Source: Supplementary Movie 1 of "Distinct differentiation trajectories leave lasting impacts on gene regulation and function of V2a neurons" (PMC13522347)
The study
The authors turn human pluripotent stem cells into V2a interneurons, an excitatory class found in hindbrain and spinal cord, through two progenitor routes: neurectoderm progenitors (NEP) or neuromesodermal progenitors (NMP). They compare gene regulation and activity of the resulting cultures.

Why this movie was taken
It is part of the recordings of spontaneous activity in maturing cultures. This one is labelled d23 NEP: an NEP-derived culture at day 23, after dissociated day-19 cells were replated in a 96-well plate. The culture is mixed (V2a neurons, motor neurons, other interneurons), dense and with overlapping cells; the stem cell line is not stated. Cells are loaded with the calcium dye Fluo4-AM, which brightens when calcium rises; the single channel is shown in false colour, apparently dark purple for low and yellow-white for high signal. Single field, 10x objective, 2 frames per second for 1 min at 37 °C; clock printed in the frames. No scale bar.

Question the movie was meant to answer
Is there spontaneous calcium activity in this culture at this age, in which parts of the field, and how is it timed between cells?

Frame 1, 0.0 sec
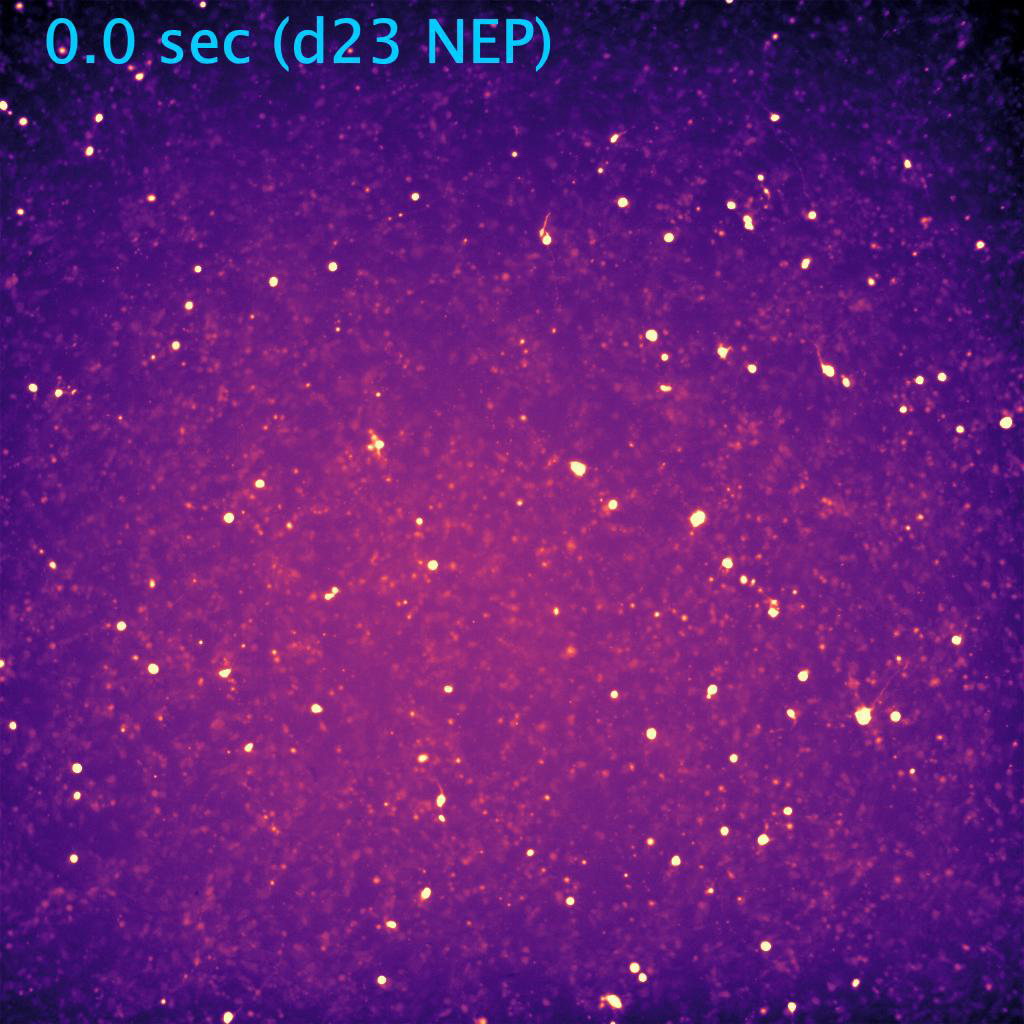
This culture is a dense, mixed carpet of young human neurons, with V2a interneurons among motor neurons and other interneurons, four days after the cells were dissociated and replated to regrow their processes and contacts. In hindbrain and spinal cord, V2a cells release glutamate and drive motor neurons and other premotor cells. When such a neuron fires, voltage-gated calcium channels open and Fluo-4 in the soma brightens within a fraction of a second, then dims over seconds as pumps and exchangers clear the calcium. Immature neurons can also fire alone or produce slow calcium waves, so timing between cells will help separate isolated activity from coupled activity, though synchrony alone would not prove synapses.

At time zero most somata hold low to moderate Fluo-4 signal, packed too closely to outline individually, while scattered compact cells are near saturation and a few of these extend short processes. One frame cannot say whether those bright cells are caught mid-transient; many of the round, process-free ones are probably stressed or dying cells with lasting high calcium, or heavily dye-loaded. The higher signal toward the middle probably owes much to uneven illumination and out-of-focus cells, so activity must be judged from each cell's change against its own baseline.

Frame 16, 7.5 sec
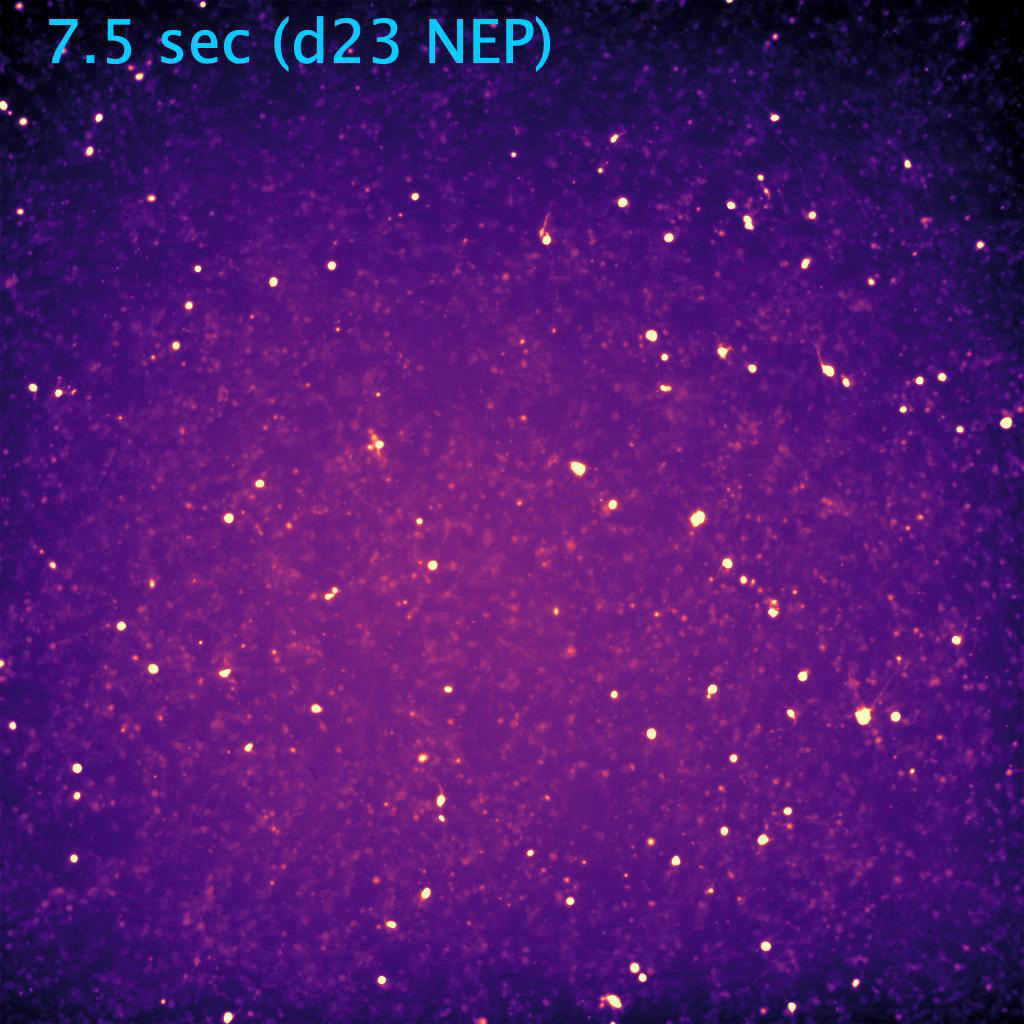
The network as a whole is quiet, while a few neurons fire alone. At least six somata, mostly in the outer carpet, brighten abruptly at different moments between about 3 and 7 s while their neighbours stay level. Each rises within 0.5 to 1 s, and those followed to the end dim again over about 3 to 5 s. That is the time course expected when a short run of action potentials lets calcium in and pumps and exchangers then clear it. One soma lights up together with a short process, so calcium probably enters neurites too. Intrinsic spiking, such as persistent sodium current supports in spinal cultures, could drive these cells, and release from internal stores is an alternative.

The rest of the carpet and the haze between somata lose about a sixth of their displayed Fluo-4 signal at an almost steady pace, in centre and periphery alike. Calcium clearance after a shared burst should be fast at first and then slow. So even a loss fits dye bleaching under the lamp better, although a slow fall in resting calcium is possible. The compact bright cells stay bright, but display saturation could hide modest changes.

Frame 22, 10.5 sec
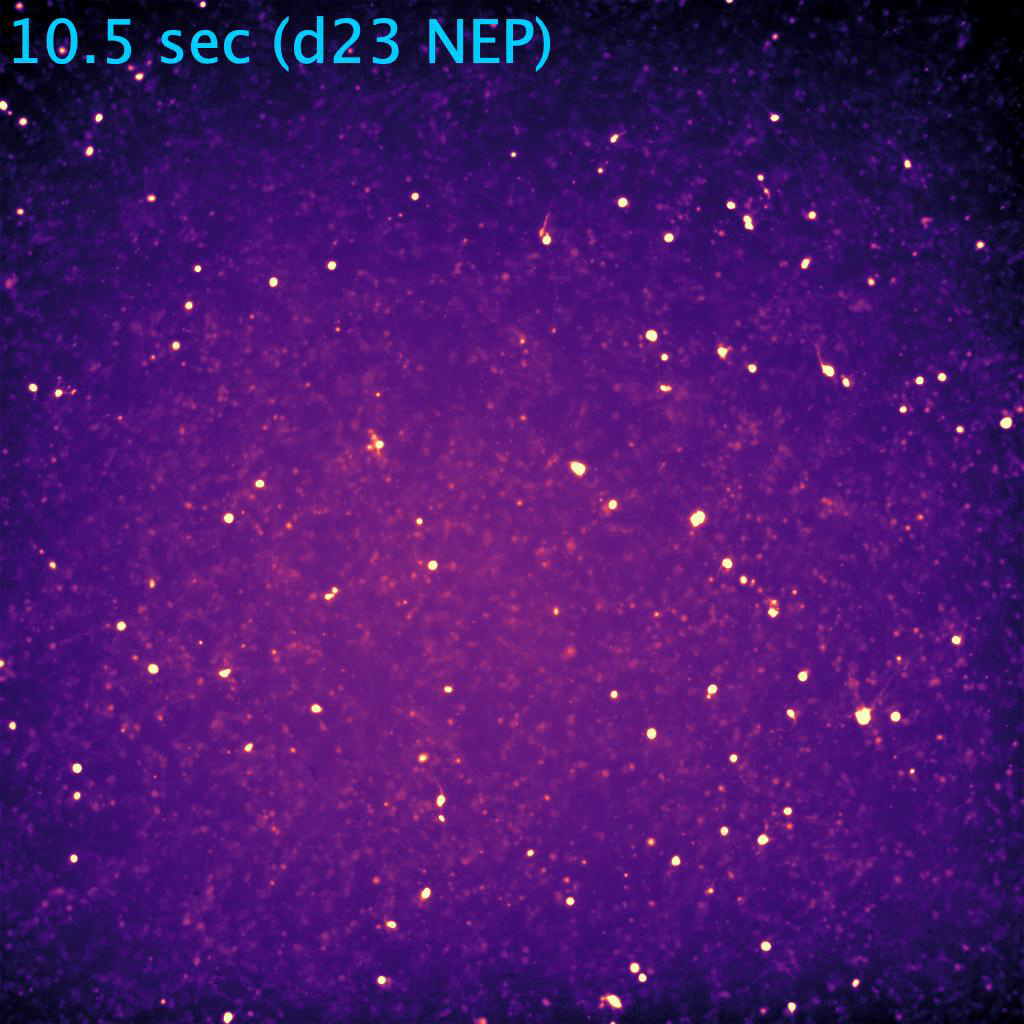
The network stays in its quiet phase, with no shared rise, while single neurons keep firing on their own. At least four more somata brighten sharply between about 9 and 10 s. One near the edge of the field sits against a compact bright cell that does not change, and the others lie further in, including one above the centre. Their neighbours stay level, so these spikes, if that is what they are, do not yet recruit a group. The cells are scattered and their rises do not coincide exactly, which fits intrinsic firing in separate neurons better than a small coupled circuit.

Most other neurons probably hold calcium near its resting level. The carpet's Fluo-4 signal goes on sinking at the same slow, even pace as before, which again points to dye bleaching rather than clearance after a burst. The compact bright cells and their short processes hold steady, as expected for lasting high calcium or heavy dye loading.

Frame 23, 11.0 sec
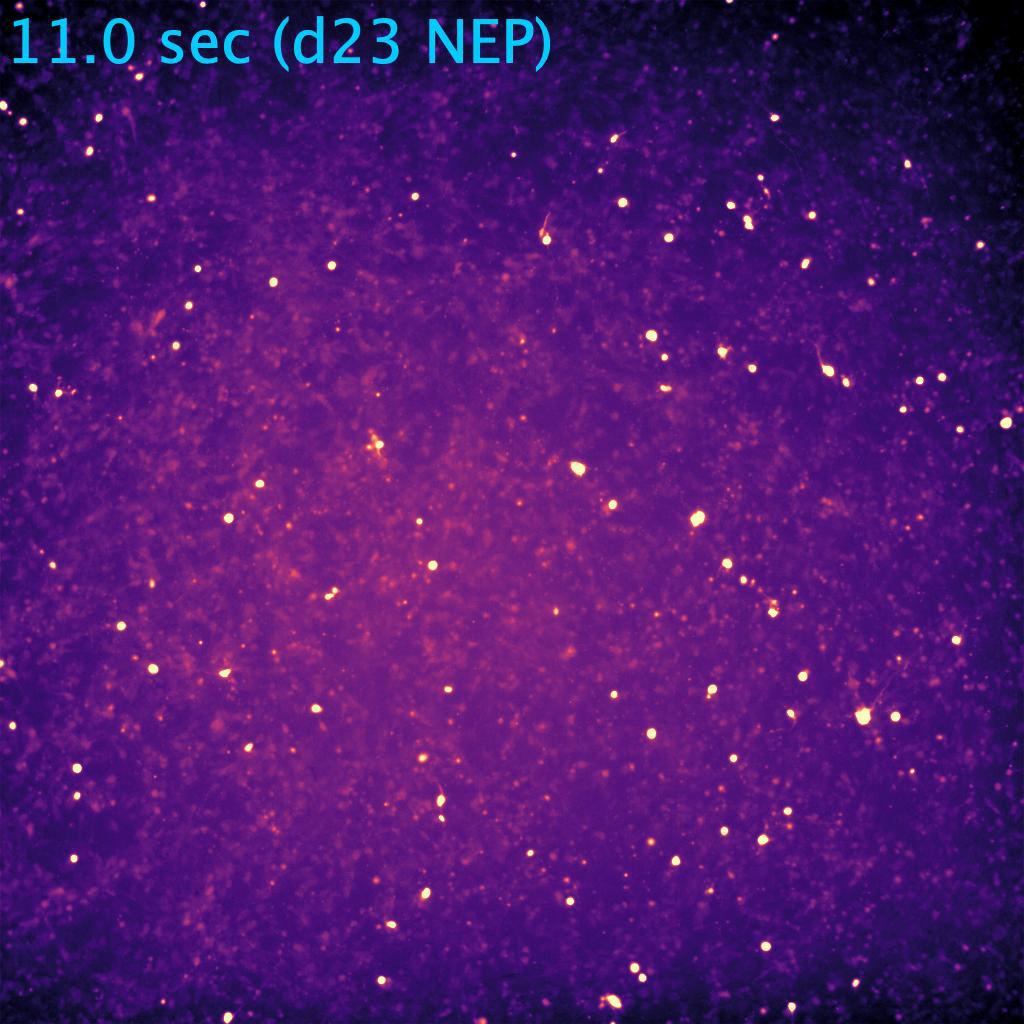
A large group of neurons on one side of the culture has just begun to fire together, ending the quiet phase. Within one 0.5 s interval, Fluo-4 rises in many previously dim somata and in the haze of neurites between them. The rise is strongest at one corner and covers about three fifths of the field, while the opposite side barely changes. A few elongated cells or processes stand out newly, so calcium probably enters neurites as well as somata. The patchy, cell-by-cell rise and the steady compact bright cells argue against a lamp or focus flicker.

Recruitment this fast probably reflects action potentials passed on by excitatory synapses, possibly from V2a cells. Mouse hindbrain V2a neurons in culture develop synchronized bursts, and when they are grown with motor neurons these depend on AMPA receptors (PMC6811747). Glial calcium waves are far slower, about 10 to 20 micrometres per second in cultured astrocytes (PMC5640625). Electrical synapses between neurons would be fast enough too; they link excitatory Shox2 interneurons in young mouse spinal cord (PMC6333440). Blockers would be needed to tell these apart. Whether the silent side joins later or belongs to a separate circuit is still open.

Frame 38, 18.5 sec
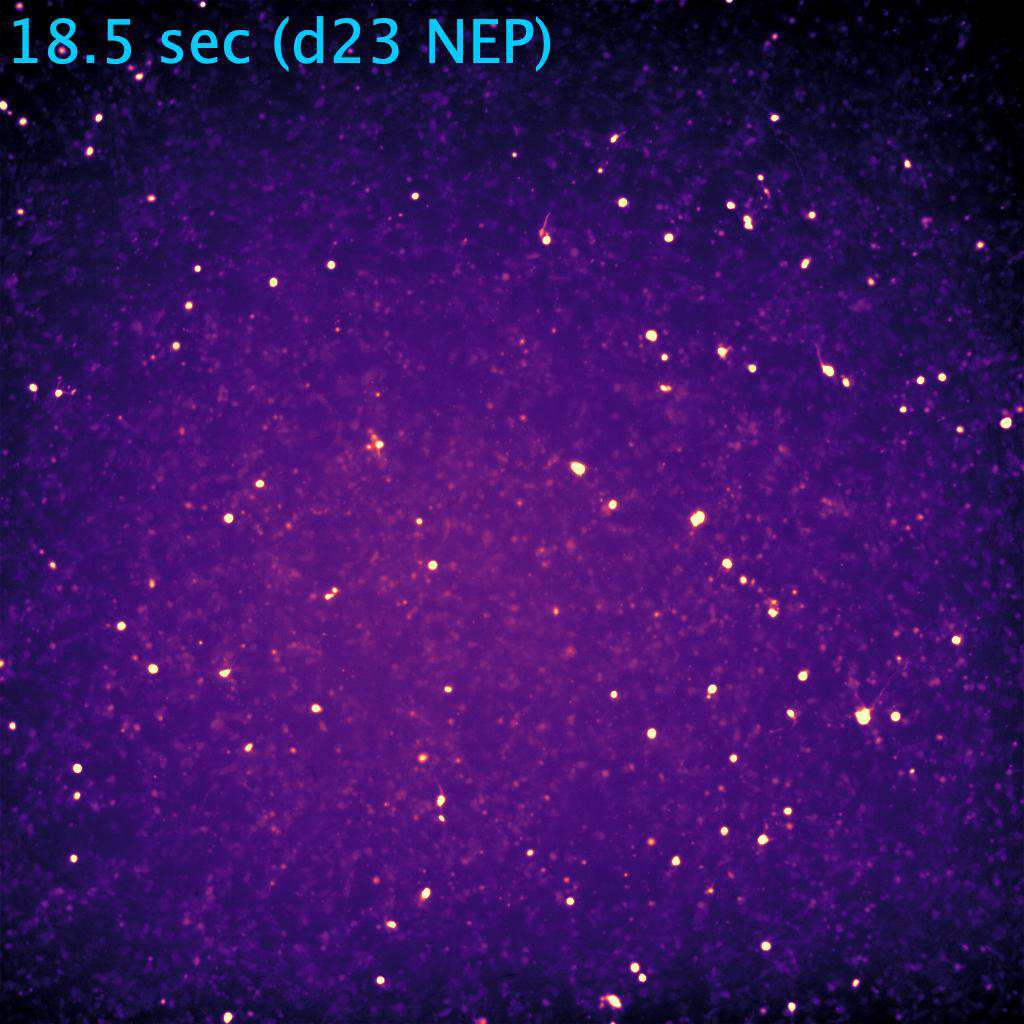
The burst sweeps across the culture to the side that had been silent, then the whole network falls quiet again. By 11.5 s the centre and the far side have brightened and the field as a whole is at its peak, while the corner where the burst began is already dimming. The two sides therefore belong to one coupled network, crossed within about 1 s of the first rise. A 10x field usually spans about a millimetre, so this is probably far too fast for a glial calcium wave and fits spikes relayed through excitatory or electrical synapses. Several neurons that fired alone earlier also join.

The burst's Fluo-4 signal drops to about 40% of its peak within 1 s and to less than 10% by 15 s, as expected when firing stops and calcium is cleared. Synaptic depression or calcium-activated potassium currents probably end such bursts, but neither is tested here. After 15 s only the slow, even loss seen before the burst remains, most likely bleaching. That initial decline never had the fast phase seen here, so it gives no sign of a burst just before recording. One peripheral soma fires again alone at about 15 s. The compact bright cells still show no clear response.

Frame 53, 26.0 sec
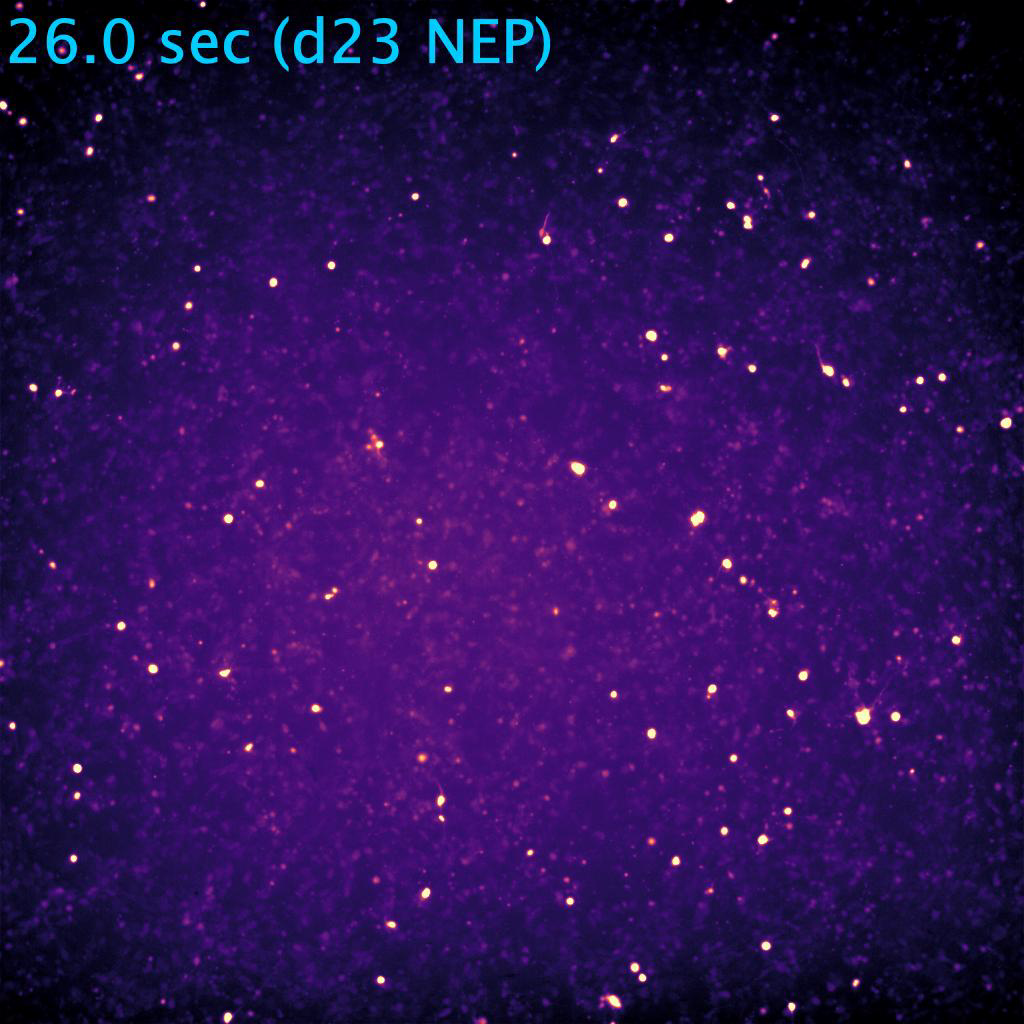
The network fires no burst for the whole 7.5 s, so about 15 s have now passed since the last one began, but single neurons still fire alone. A peripheral soma that had already flashed alone earlier brightens again at about 20 s, and one at the edge of the field does so at about 22.5 s. Several weaker rises in scattered somata follow by 26 s. None spreads to its neighbours. Other spinal cultures show a similar mixture: blocking AMPA receptors removes the network bursts and leaves asynchronous intrinsic spiking at roughly a third of recording sites (PMC7198714).

The long pause despite this firing fits a network that needs time to recover its excitability, for example by refilling depleted synaptic vesicles, or one that waits until enough cells happen to fire together. Small events could go undetected at 10x in overlapping cells. Elsewhere Fluo-4 sinks slowly and smoothly in somata and neurite haze at an almost unchanged fractional rate. Dye bleaching is the likelier cause, since the burst's own signal had already decayed. The compact bright cells remain largely unchanged.

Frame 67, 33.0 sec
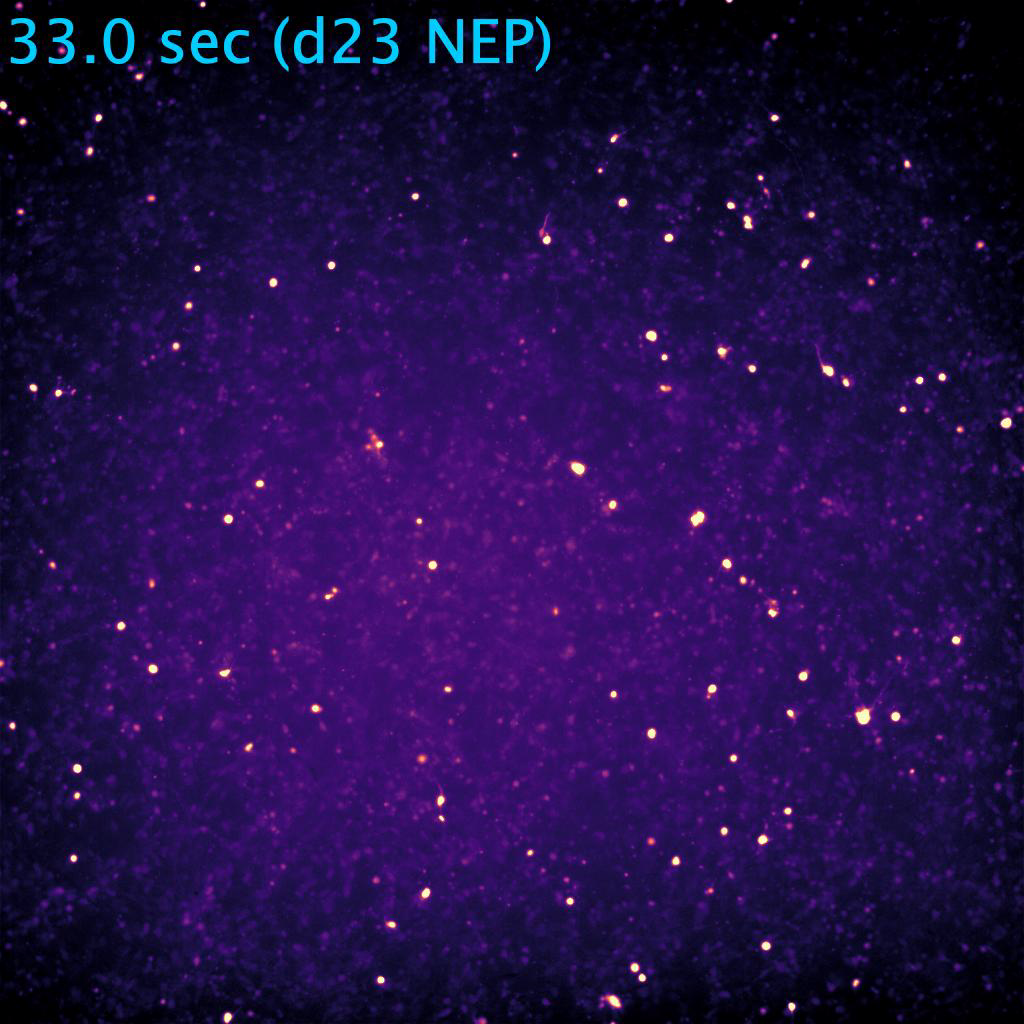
The network's pause ends in the last frame of this interval, as a second burst begins faintly. At 33.0 s, Fluo-4 starts to rise in a patch of carpet on the side away from the corner where the first burst arose, while the rest of the field is still at baseline. The rise is small, a few display levels, but it spans many neighbouring somata and the haze between them, unlike the single-cell events. It comes about 22 s after the first burst began.

Until then single neurons fire alone. One peripheral soma that flashed before the first burst does so again at 27 s together with its short process, and another near the edge brightens at about 31.5 s. Neither recruits visible neighbours, so a lone neuron is usually not enough to ignite the network; ignition probably needs several cells firing together once excitability has recovered.

Elsewhere Fluo-4 still sinks slightly and evenly, far too long after the first burst for lingering clearance, so bleaching or dye loss is the likelier cause. The compact bright cells stay largely unchanged, but near saturation they cannot serve as a bleaching control.

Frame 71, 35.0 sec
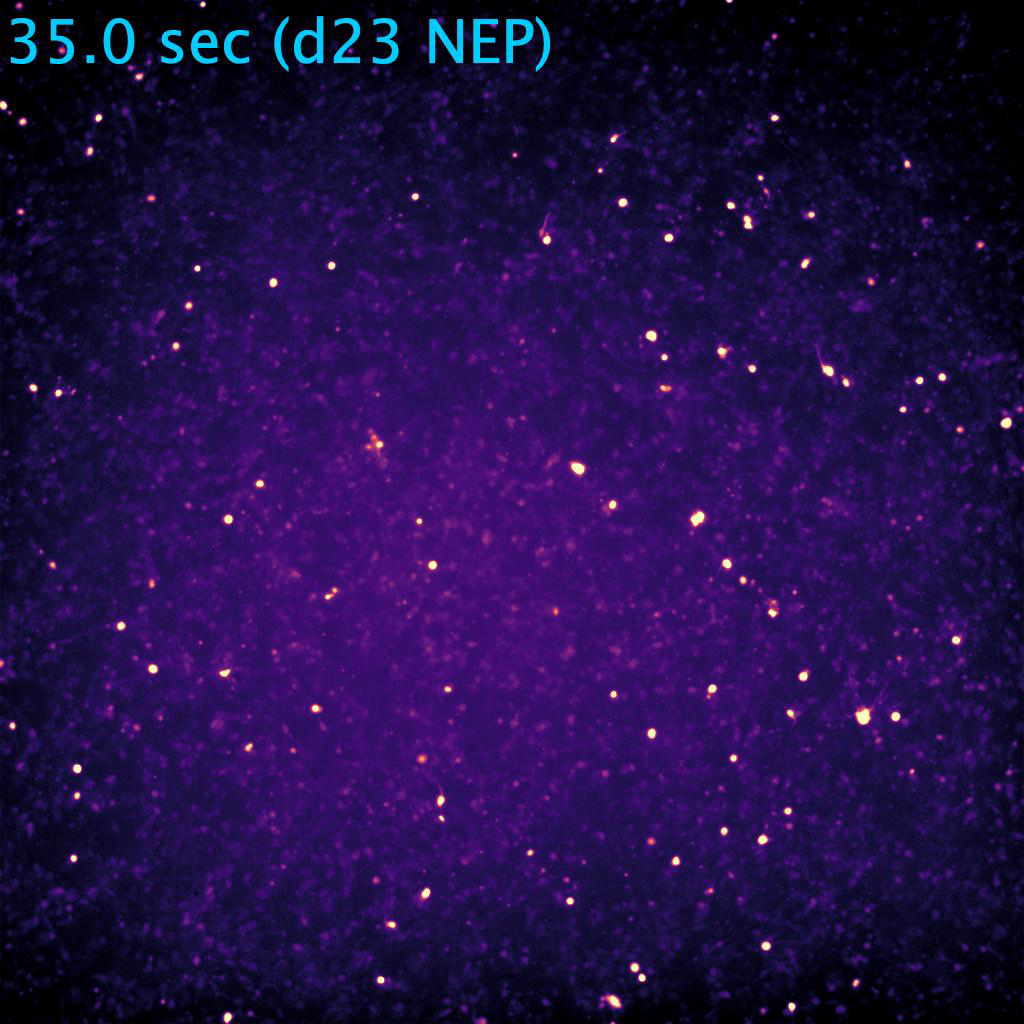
The second burst spreads from the patch where it had just begun to the whole network. By 33.5 s, Fluo-4 has risen in somata and neurite haze across nearly all of the field, weakest in one far corner. By 34.0 s it is dimming in the centre and around the starting patch, but still climbing along the opposite edge. That edge includes the corner where the first burst began, so cells that led the first burst are among the last to peak in the second. The front again crosses the field within about 1 s, and it travels on a different path. The elongated cell near the edge, which fired in the first burst, takes part again.

Ignition can therefore begin in more than one place, and no single fixed leader drives both bursts. Cultured cortical networks likewise alternate between several burst initiation zones (PMC6554329). The opposite order of recruitment also rules out a camera scanning effect.

By 35.0 s about 30% of the rise remains, with many somata and the elongated cell still above their pre-burst level while calcium is cleared. The compact bright cells again show no clear response. Two onsets about 22 s apart cannot establish a rhythm.

